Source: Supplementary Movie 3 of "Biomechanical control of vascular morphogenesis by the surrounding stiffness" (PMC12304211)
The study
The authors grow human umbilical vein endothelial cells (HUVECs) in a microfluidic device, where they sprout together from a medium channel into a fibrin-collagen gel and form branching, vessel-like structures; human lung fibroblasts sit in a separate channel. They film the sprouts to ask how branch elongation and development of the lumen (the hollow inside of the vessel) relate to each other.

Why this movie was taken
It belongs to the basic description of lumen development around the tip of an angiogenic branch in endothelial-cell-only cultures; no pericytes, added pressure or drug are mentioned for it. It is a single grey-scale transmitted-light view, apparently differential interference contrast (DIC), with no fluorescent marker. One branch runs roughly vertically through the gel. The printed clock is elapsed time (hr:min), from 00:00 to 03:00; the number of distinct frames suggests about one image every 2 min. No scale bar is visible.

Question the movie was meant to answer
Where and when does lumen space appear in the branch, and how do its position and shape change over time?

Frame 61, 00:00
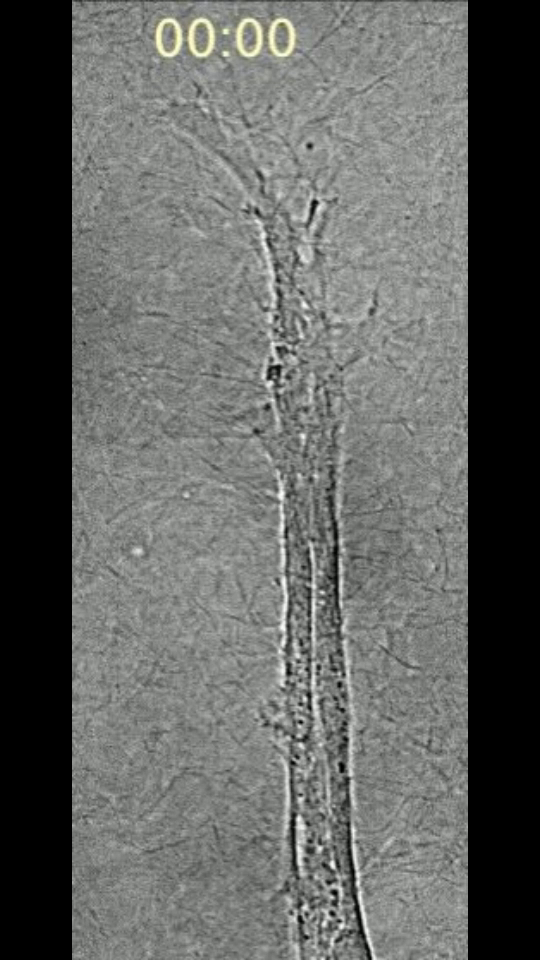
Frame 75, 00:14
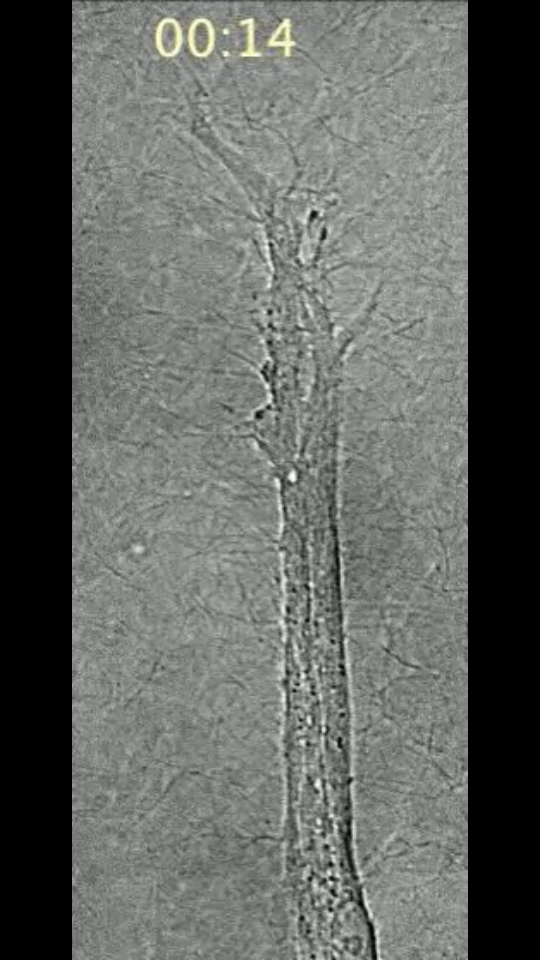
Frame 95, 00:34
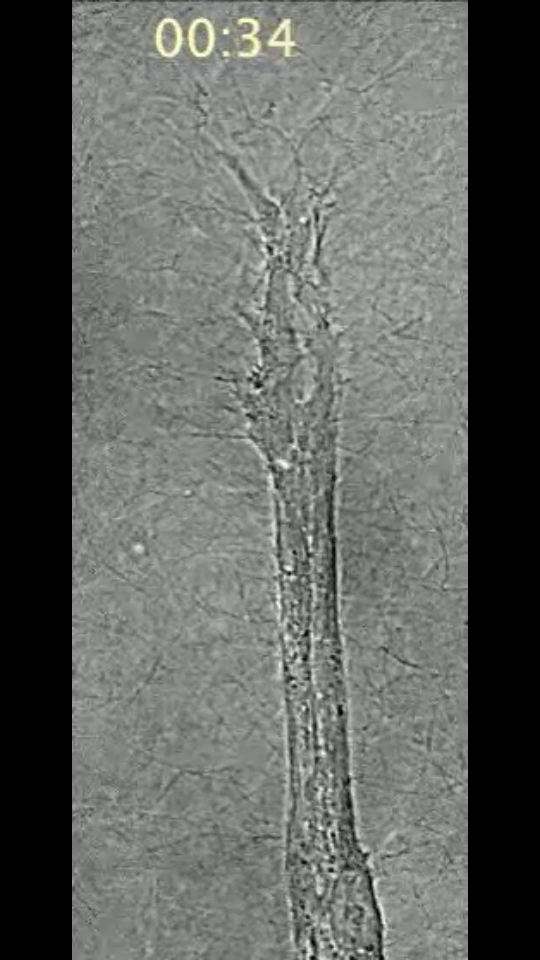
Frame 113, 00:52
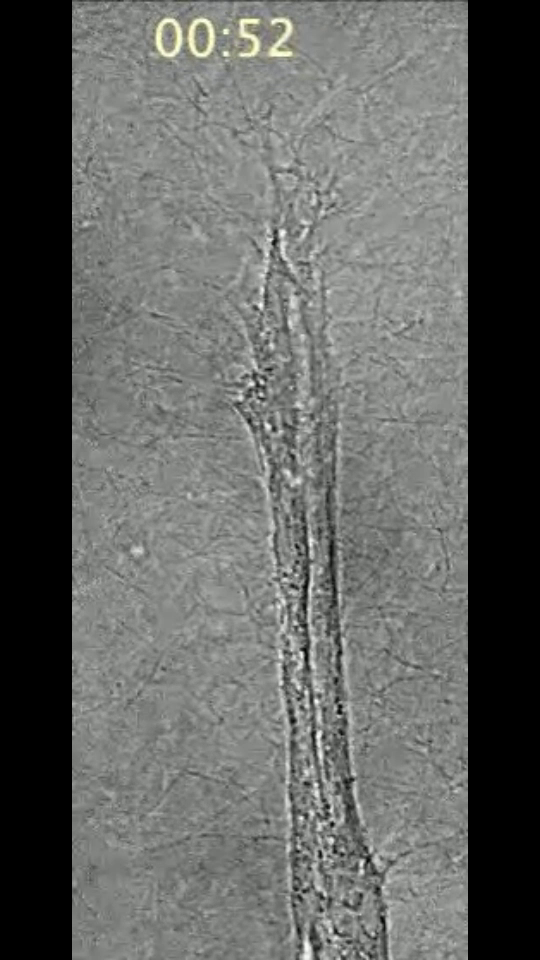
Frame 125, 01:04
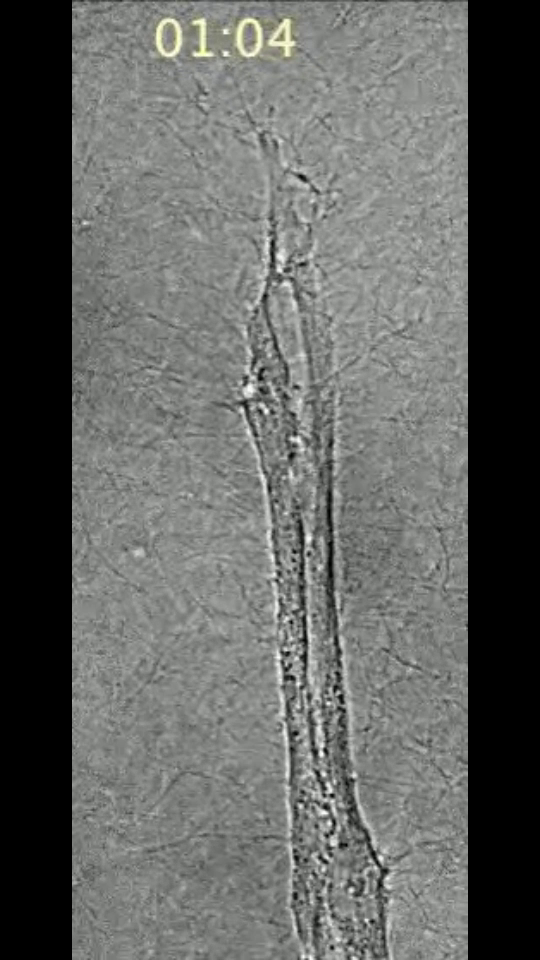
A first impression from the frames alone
The first pockets narrow and lose their outlines before the lasting cavity opens in the same place. Seen: a slit rounds into a smooth oval, a second oval forms ahead of it, and both line up end to end. By 00:46 both are narrower, by about 00:52 they become one thin uneven strip, and from about 00:56 this opens into a longer, sharply bounded cavity. The dense front is slipping back during the collapse. Known: endothelial vacuoles can fuse, grow and shrink. Inference: the pockets may empty into a flat shared intercellular cleft (by exocytosis or fusion) that then inflates, so the late cavity would be a second opening event rather than growth of the ovals. Squeezing by a contracting tip, or nuclei leaving focus, could look the same.

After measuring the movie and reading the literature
Tip pockets merge, narrow, then lumen widens
In one filmed vessel sprout, two small oval hollows near the tip join and thin by about a fifth to a quarter without closing, and within a few minutes a wider, longer cavity opens there.

What cannot be settled comes first: there is one optical plane and no membrane, nuclear or fluid label, so neither the true volume of the pockets nor whether they lie inside or between cells can be tested. The evidence is one sequence in one branch.

Just behind the tip a slit rounds into an oval by about 0:30, a second oval forms ahead of it, and by 0:42-0:48 they sit end to end and appear to run together into a thin bright strip. Traced between its dark walls, the upper pocket narrows from a mean of 24.5 to 20.2 px and the lower from 28.7 to 20.9 px between 32-40 and 46-54 min; the enclosed area falls about 18%. The space never shuts, so 'collapse' is too strong.

The upper gap then widens from 20 to 33 px between 54 and 58 min, and the lower follows after about 60 min. The right wall is nearly steady and the left boundary lies further out, so the new cavity takes in former flank ground. Narrowing has no single side: in the upper pocket only the right wall moves in, in the lower pocket both do.

Several results limit this. The traces were guided by hand-picked positions. At one level the left guide passes from a fading line to an outer line that was already present, so a septum may have been lost instead of a wall having moved; at the next level down the wall seems to slide. The width measure cannot detect the septum between the ovals. A texture map did not track retreat of the flank cell. Gel texture and drift rule out scene-wide focus or stage movement, not local tilt.

The full sequence appears in 0 of 4 other movies. In Movie 4 alone a tip pocket grows, then shrinks and splits; the authors' Fig. 1f plots its rise, fall and partial rebound. The paper describes a vacuole-like structure joining the older lumen. Supplementary Fig. 2b, of this branch, outlines the strip and the later cavity but not the ovals.

Nearest in print, zebrafish tip cells form junctional rings that collapse before stable luminal pockets appear (PMC11564304); transient pockets that merge (PMC8380458) and vacuoles that fuse, grow and shrink (PMC3899873) are also described. What remains new is a wall-by-wall course in one sprout. Rearrangement of the flank cell is the likeliest cause, at about even odds, and exocytosis into a cleft is possible but untested.

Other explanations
Not mutually exclusive, so the figures do not sum to 100%.
1. Local tilt, flattening or rotation out of the plane at constant volume (about 30%). For: one optical plane; right wall moves without the left in the upper pocket. Against as global defocus: gel texture constant. Local tilt not excluded.
2. A separate left-side space opens and its septum is lost (about 25%). For: in rows 300-316 the line at x about 283 fades while a line at x about 266, present since about 0:26, darkens at 54-58 min. Against: rows 316-332 look like a moving wall.
3. Vacuoles emptied by exocytosis into an intercellular cleft that then inflates, the first reader's proposal (about 15%). For: fall in projected area, then rise. Against: nothing separates intracellular from intercellular space; not testable here.
4. Ovals are nuclei (about 7%). Against: they change shape within minutes, run together end to end, and lie where the authors outline lumen. No nuclear label.
5. Contraction of the whole tip squeezing the space (about 15%). For: the front is pulled back over this period, by eye. Against: by eye the branch is broad, not narrow, at 0:46-0:52; outer width was not measured.

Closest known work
Nearest: PMC11564304 (opened). In wild-type zebrafish anastomosis, immature junctional rings form transiently and collapse, with myosin enrichment, before stable luminal pockets. Same: an unstable first space before a stable one. Differs: labelled junctions, contact between two sprouts, true collapse.
PMC8380458 (opened): transient luminal pockets between tip cells; in rasip1 mutants intracellular pockets later join the junctional compartment, tested with tracer and VE-cadherin. Same: local transient pockets that merge. Differs: mutant zebrafish, no width course.
PMC3899873 (opened): summarises vacuoles that fuse, grow, shrink and disappear and are exocytosed to make lumen; its vacuolation-only model gives continuously collapsing lumens in one-cell-thick vessels.
PMC5598984, PMC7307772 (abstracts only): vacuole fusion and apical targeting.
LEFT AS NEW: only the wall-by-wall course in one unlabelled HUVEC sprout, namely partial narrowing followed by one-sided opening that starts distally.

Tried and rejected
Scene-wide defocus: rejected. Drift: rejected. Duplicate frames: pairs only. Closure of the pockets: rejected, mean gap never below about 18.6 px. 'Narrowing is mainly at the right wall': kept for the upper pocket only; in the lower pocket both walls move in. Texture kymograph for flank retreat: inconclusive. Wall-to-wall width as a test of septum loss: fails its own check, since the neck reads about 20 px while ovals are separate. Full repeat elsewhere: 0 of 4.

